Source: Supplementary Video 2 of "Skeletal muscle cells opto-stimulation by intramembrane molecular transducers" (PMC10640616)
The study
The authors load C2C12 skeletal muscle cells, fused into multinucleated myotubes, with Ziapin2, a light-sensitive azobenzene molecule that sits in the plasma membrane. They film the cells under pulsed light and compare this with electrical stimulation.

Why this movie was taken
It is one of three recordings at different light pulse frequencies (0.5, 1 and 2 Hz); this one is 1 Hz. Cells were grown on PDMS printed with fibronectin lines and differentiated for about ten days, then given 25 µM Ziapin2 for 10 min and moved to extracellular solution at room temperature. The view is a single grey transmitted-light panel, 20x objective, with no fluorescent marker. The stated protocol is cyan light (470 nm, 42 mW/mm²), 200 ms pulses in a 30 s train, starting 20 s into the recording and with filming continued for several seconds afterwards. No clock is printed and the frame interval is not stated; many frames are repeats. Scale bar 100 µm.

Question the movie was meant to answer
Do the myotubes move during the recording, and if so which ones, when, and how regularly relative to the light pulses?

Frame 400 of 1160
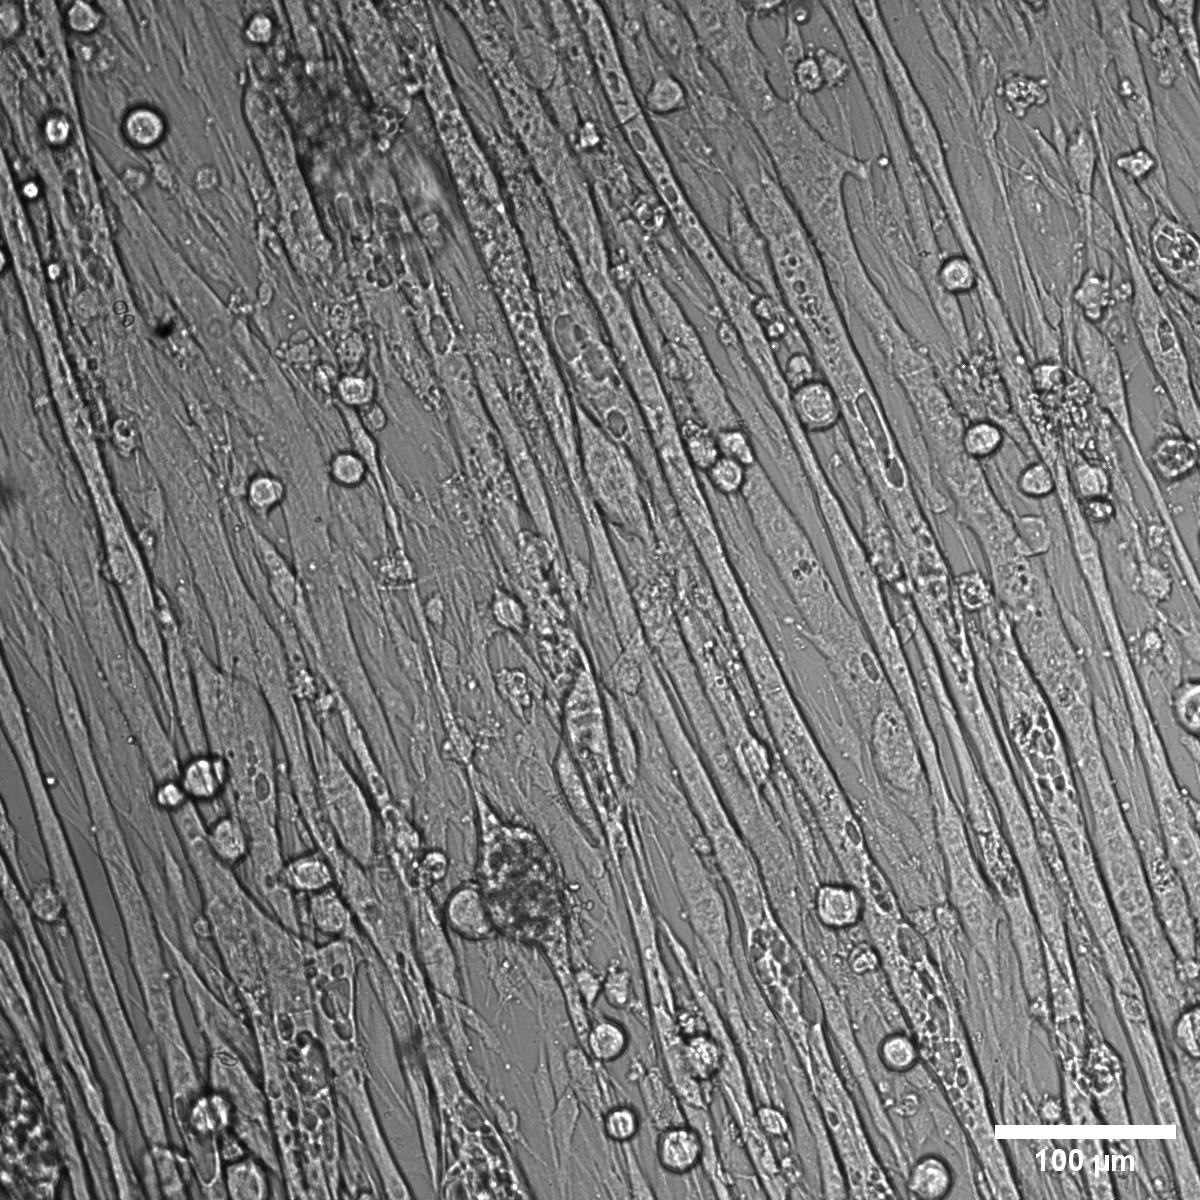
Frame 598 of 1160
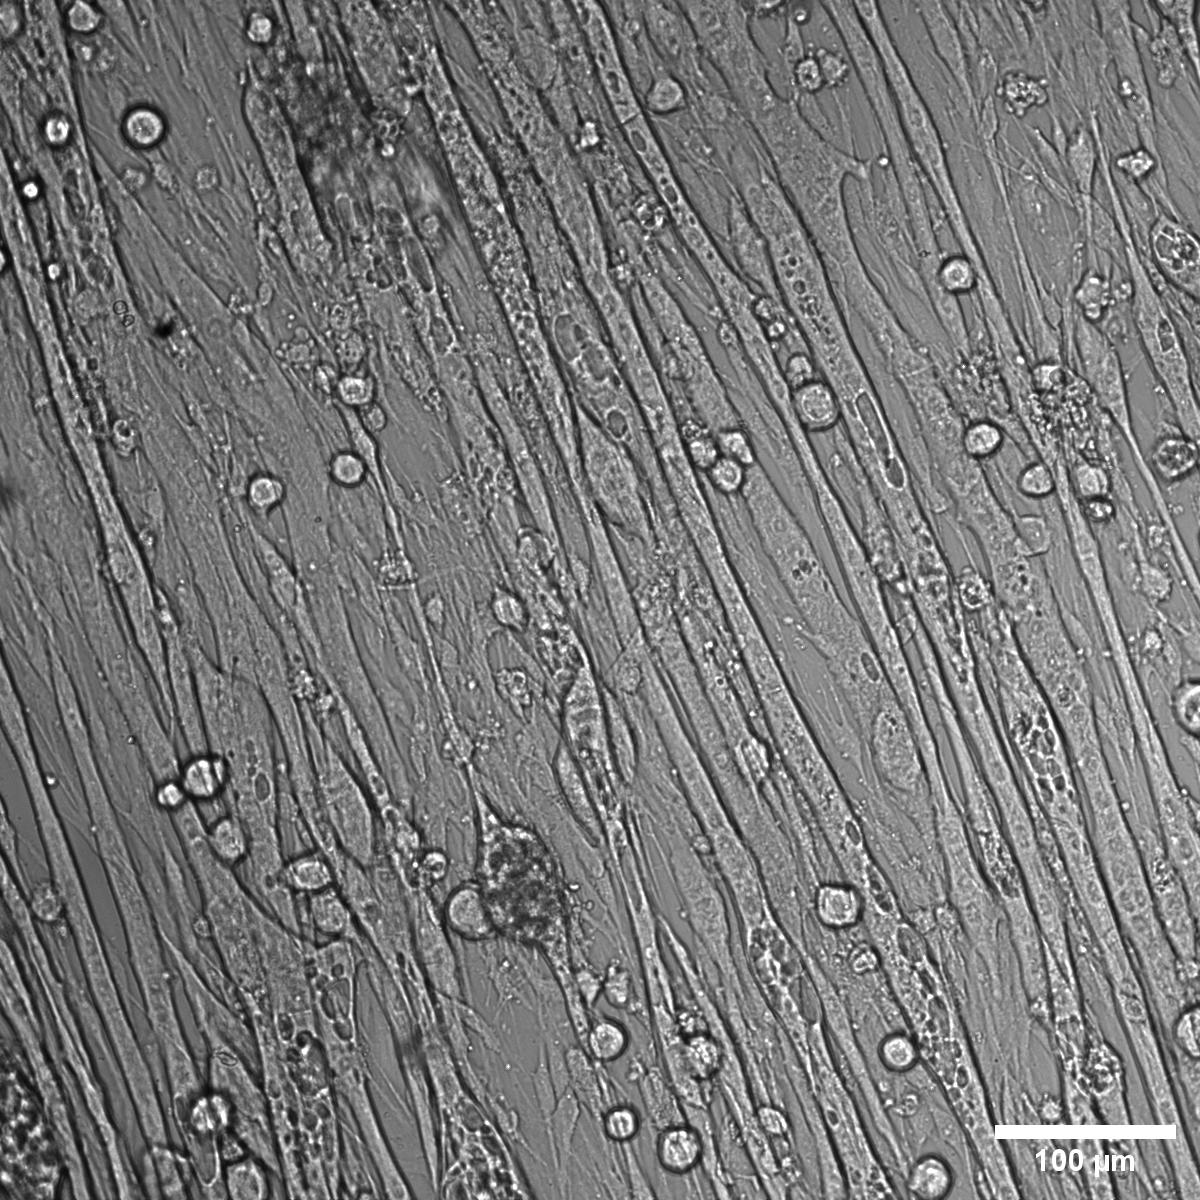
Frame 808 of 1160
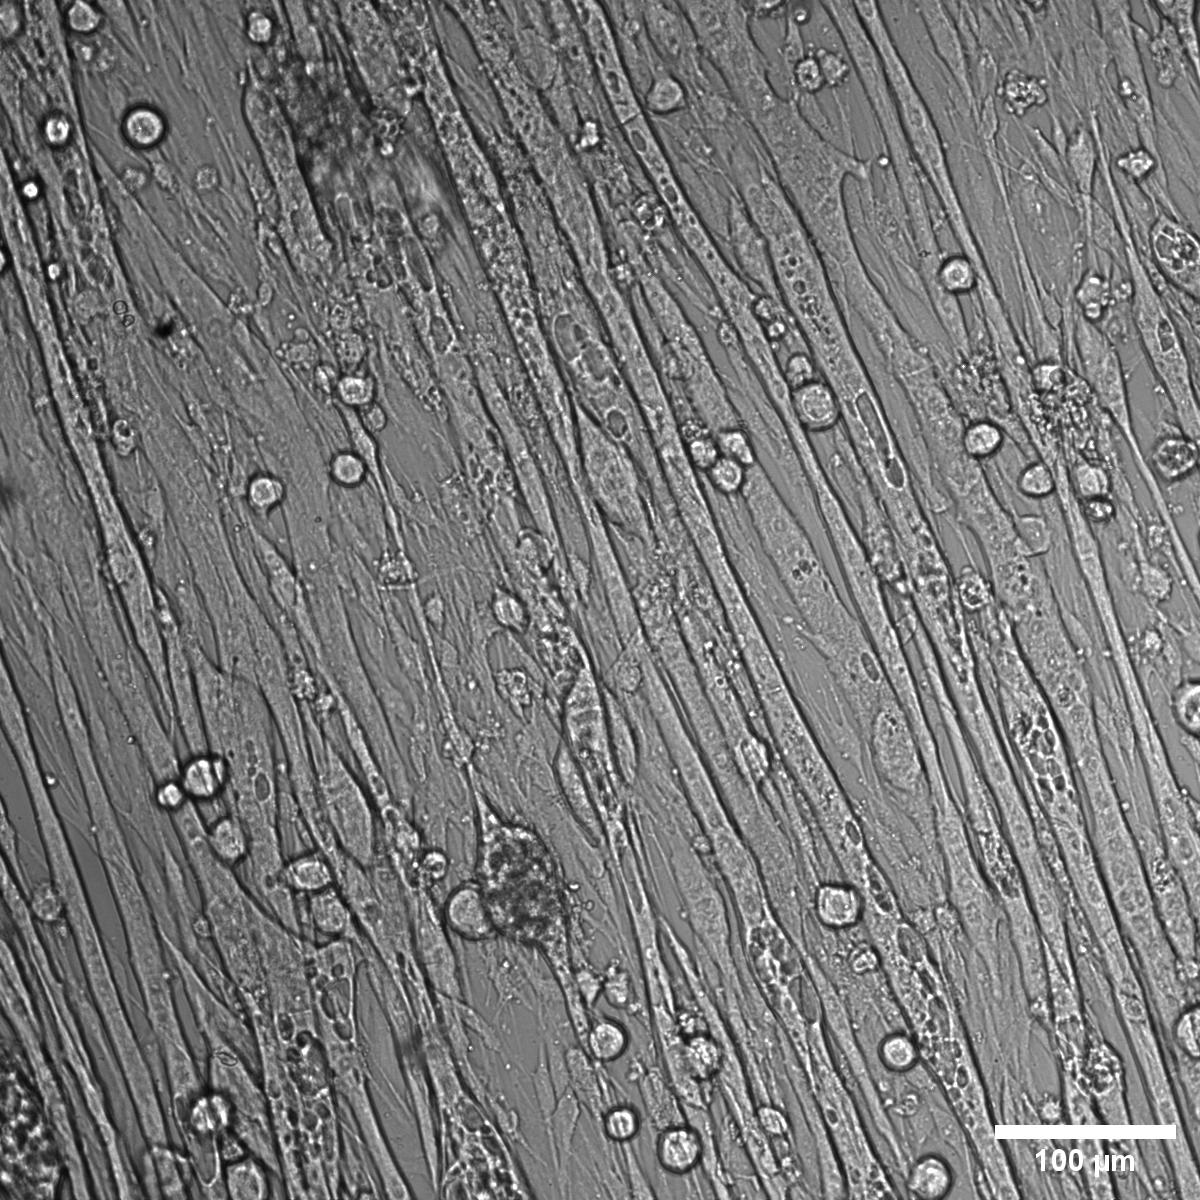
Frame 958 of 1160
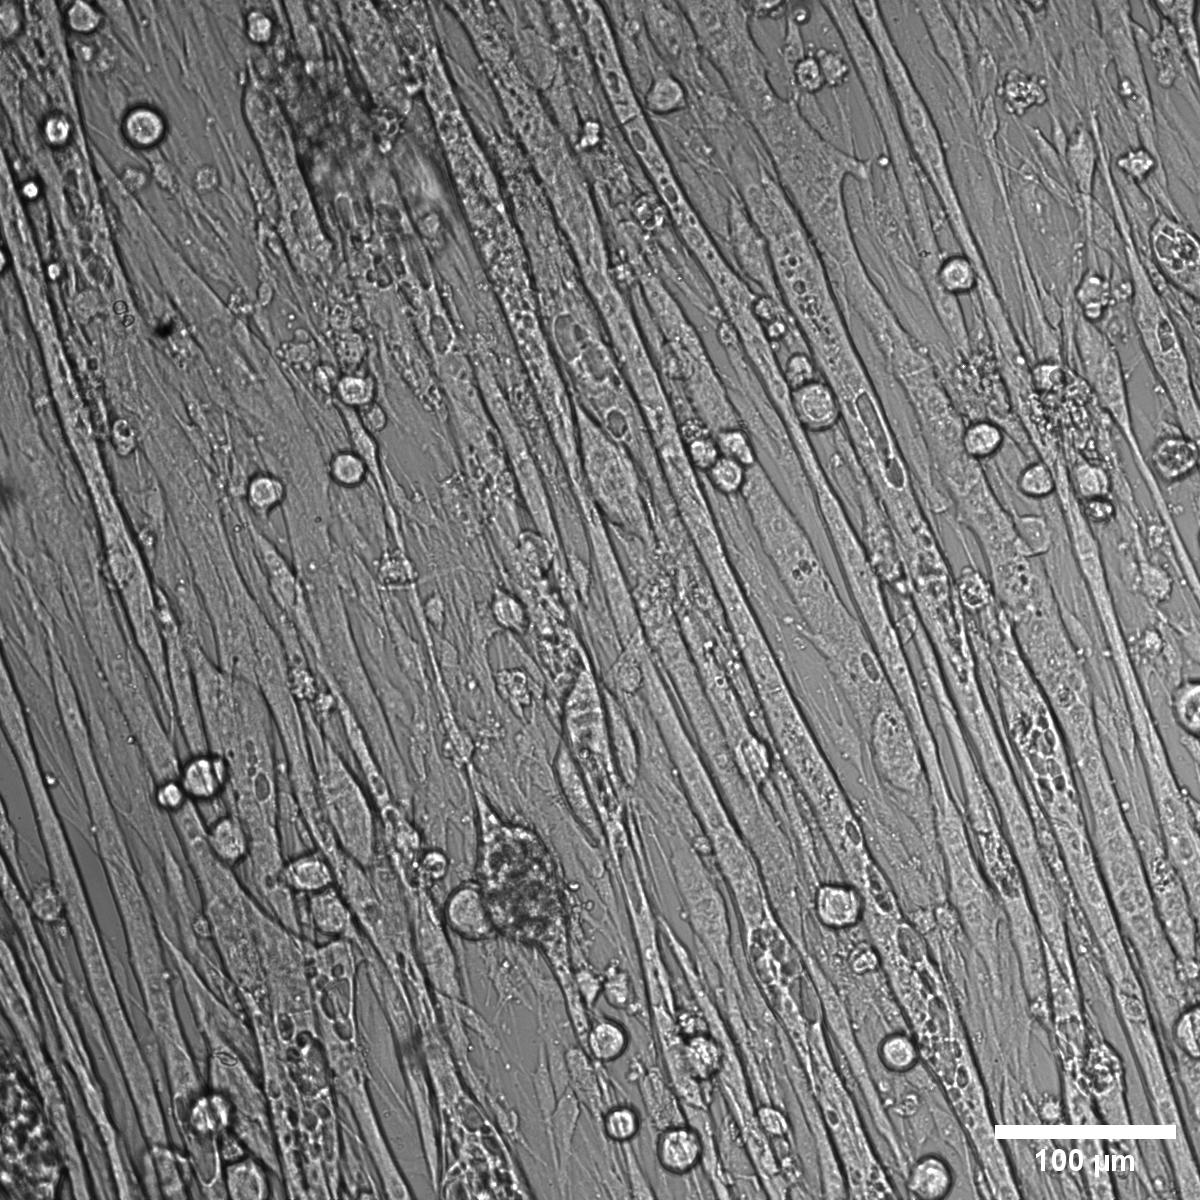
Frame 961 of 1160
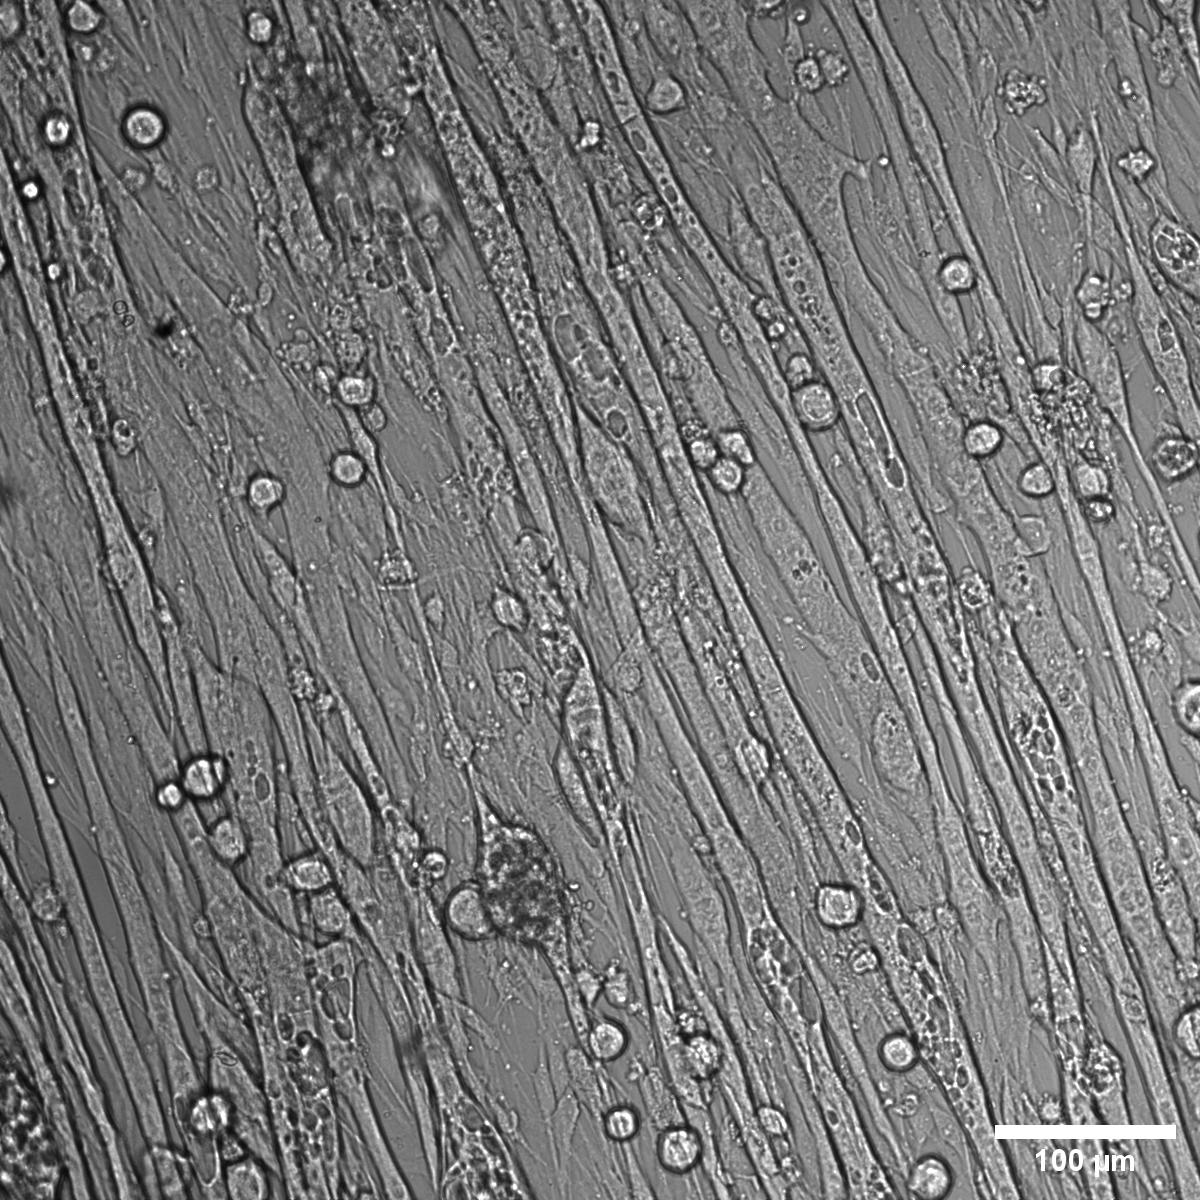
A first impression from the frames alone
The two fibres answer each pulse in a fixed order, one during the light and the other just after it; a mechanical relay is an untested explanation. The frames show the fibre under the cluster starting about 0.1 s after light onset and its neighbour about 0.15 s later, in the same order from first beat to last. Earlier notes proposed an off-response or slow arrival at threshold. A third possibility is that the first fibre tugs its neighbour and stretch-activated channels in the neighbour complete its depolarization; the first fibre is seen to tow adjacent strands before the neighbour fires. A fixed order and fixed lag fit all three. A simple electrically coupled pair should not lag this long, because action potentials spread along and between coupled muscle cells in milliseconds (established knowledge). The lag is seen; its cause is inference.

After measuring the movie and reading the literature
Two neighbouring muscle fibres answer light in order
On all 30 light pulses one muscle fibre shortens about 0.1 s after the light comes on and its neighbour 0.13-0.17 s later, with the gap slowly widening; the cause is untested, but a delay set within each fibre fits better than a tug from the neighbour.

What cannot be settled comes first. The tests that would separate the explanations are lighting one fibre alone, changing pulse length and blocking contraction. They cannot be run on these files. One test of the relay could be run, and it did not clear the relay away.

Seen: two neighbouring myotubes answer every 1 Hz light pulse, one early and one late. Light leaking into the image gives a clock. The fibre under the cluster begins to shorten about 0.09-0.10 s after light onset, during the light; the vacuole-packed fibre at about 0.25 s, after it. The order held on 30 of 30 beats. The lag is not fixed: it widens from 132 ms in the first six beats to 174 ms in the last six, mostly because the second fibre gets later.

Does the first fibre tug the second into firing? Before it fires, the second fibre moves at most 0.12 um, but it is measurably strained: +0.22% at one place and -0.29% at another, with static areas at 0.02% or less. Larger twitches of the first go weakly with earlier firing of the second (r = -0.28). These fit a relay. Against it, the strongest stretch does not weaken as the second fibre gets later, and some of this small strain may be smear from the first fibre. In the 2 Hz movie two myotubes about 170 um apart also differ, about 121 and 260 ms; the late one answers 30 of 60 pulses, exactly every second. On 2 of those 30 no lower-fibre beat was detected, with imperfect detection. In the 0.5 Hz movie group means are 208 to 371 ms; one group is last on 15 of 15 pulses, while two others swap order. Five of five late groups drift later; the early groups do not consistently.

The likeliest reading, an inference, is a delay set within each fibre. The source's patch-clamp figure shows hyperpolarization in light and rebound after it, which suits the late fibre but leaves the early one unexplained. In heart cells with the same dye, action potentials peak on average 42 ms after a 200 ms pulse, with large scatter and some reaching threshold before it ends.

The source paper plots whole trains and classes of behaviour, not sub-second latency. Scatter in timing is thus known; the kept order and widening lag in skeletal myotubes are what is left as new, in one pair.

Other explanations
(1) Strict off-response locked to light end (part of the 80%, perhaps a quarter of it). For: B starts 35-90 ms after light off, near the patch-clamp rebound. Against: B drifts 54 ms with constant pulses, and video 1 groups span light end to about 0.2 s after it. Not separable without changing pulse length.
(2) Mechanical relay (about 12%). For: fixed order 30 of 30; B starts near A's peak; B is locally strained first, +0.22% to -0.29%; strain at y=250-330 rises through the train (0.01 to 0.14%); r = -0.28 between A's size and B's delay has the predicted sign. Stretch channels take part in Ziapin2 responses of heart cells. Against: the strain is small and mixed in sign; the optical-flow window may smear some of A's motion into B; the strongest stretch is steady or rising while B gets later, so a rising threshold must be added; A onset against B onset r = -0.25, not positive; delays also differ between myotubes about 170 um apart in video 3, where the upper fired on 2 pulses (of 30; indices 10, 18) with no lower beat detected at either site, though detection on summed beats is imperfect.
(3) Slow electrical or calcium spread A to B (about 4%). Against: B starts nearly together along about 0.6 mm; in optogenetic C2C12, lighting one myotube had no effect on adjacent cells.
(4) Artefact or unknown (about 4%). Against: in-image clock, static controls, uniform onset along each fibre.

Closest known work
PMC12820999 (opened by keyword), nearest: Ziapin2 in mouse ventricular myocytes, 200 ms light, large spread in action-potential timing, mostly after light ends, sometimes before. Same: dye, pulse length, early and late responses. Left as new: skeletal myotubes in one field, order kept on 30 of 30 beats, and a lag widening 132 to 174 ms.
PMC11600573 (opened by keyword): stretch-activated channels in Ziapin2 action potentials, within a cell, not between cells.
PMC9984557 (opened by keyword): contraction latency near 500 ms in iPSC cardiomyocytes.
PMC5593883 (opened by keyword): activating one C2C12 myotube did not affect adjacent cells.
PMC10640616 (source, opened).
PMC4650824 (search listing only, a check, not opened): channelrhodopsin action potentials in C2C12.

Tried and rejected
Two-class (on/off cell) reading: not adequate, because group delays fill 0.1-0.37 s. Fixed lag: rejected by block folding. 'B is not pulled before it fires', implied by the small displacements in a check: rejected by the strain test, which found +0.22% to -0.29%. 'Order is always stable': not kept for L versus M3 in video 1. First whole-movie clock for video 3 smeared phases and was replaced by 12-pulse windows. Single-beat lags (104-209 ms) alternate with sampling phase, so drift uses pooled beats. Strip at (690,950), stretched first and then reversing, left unclassified.

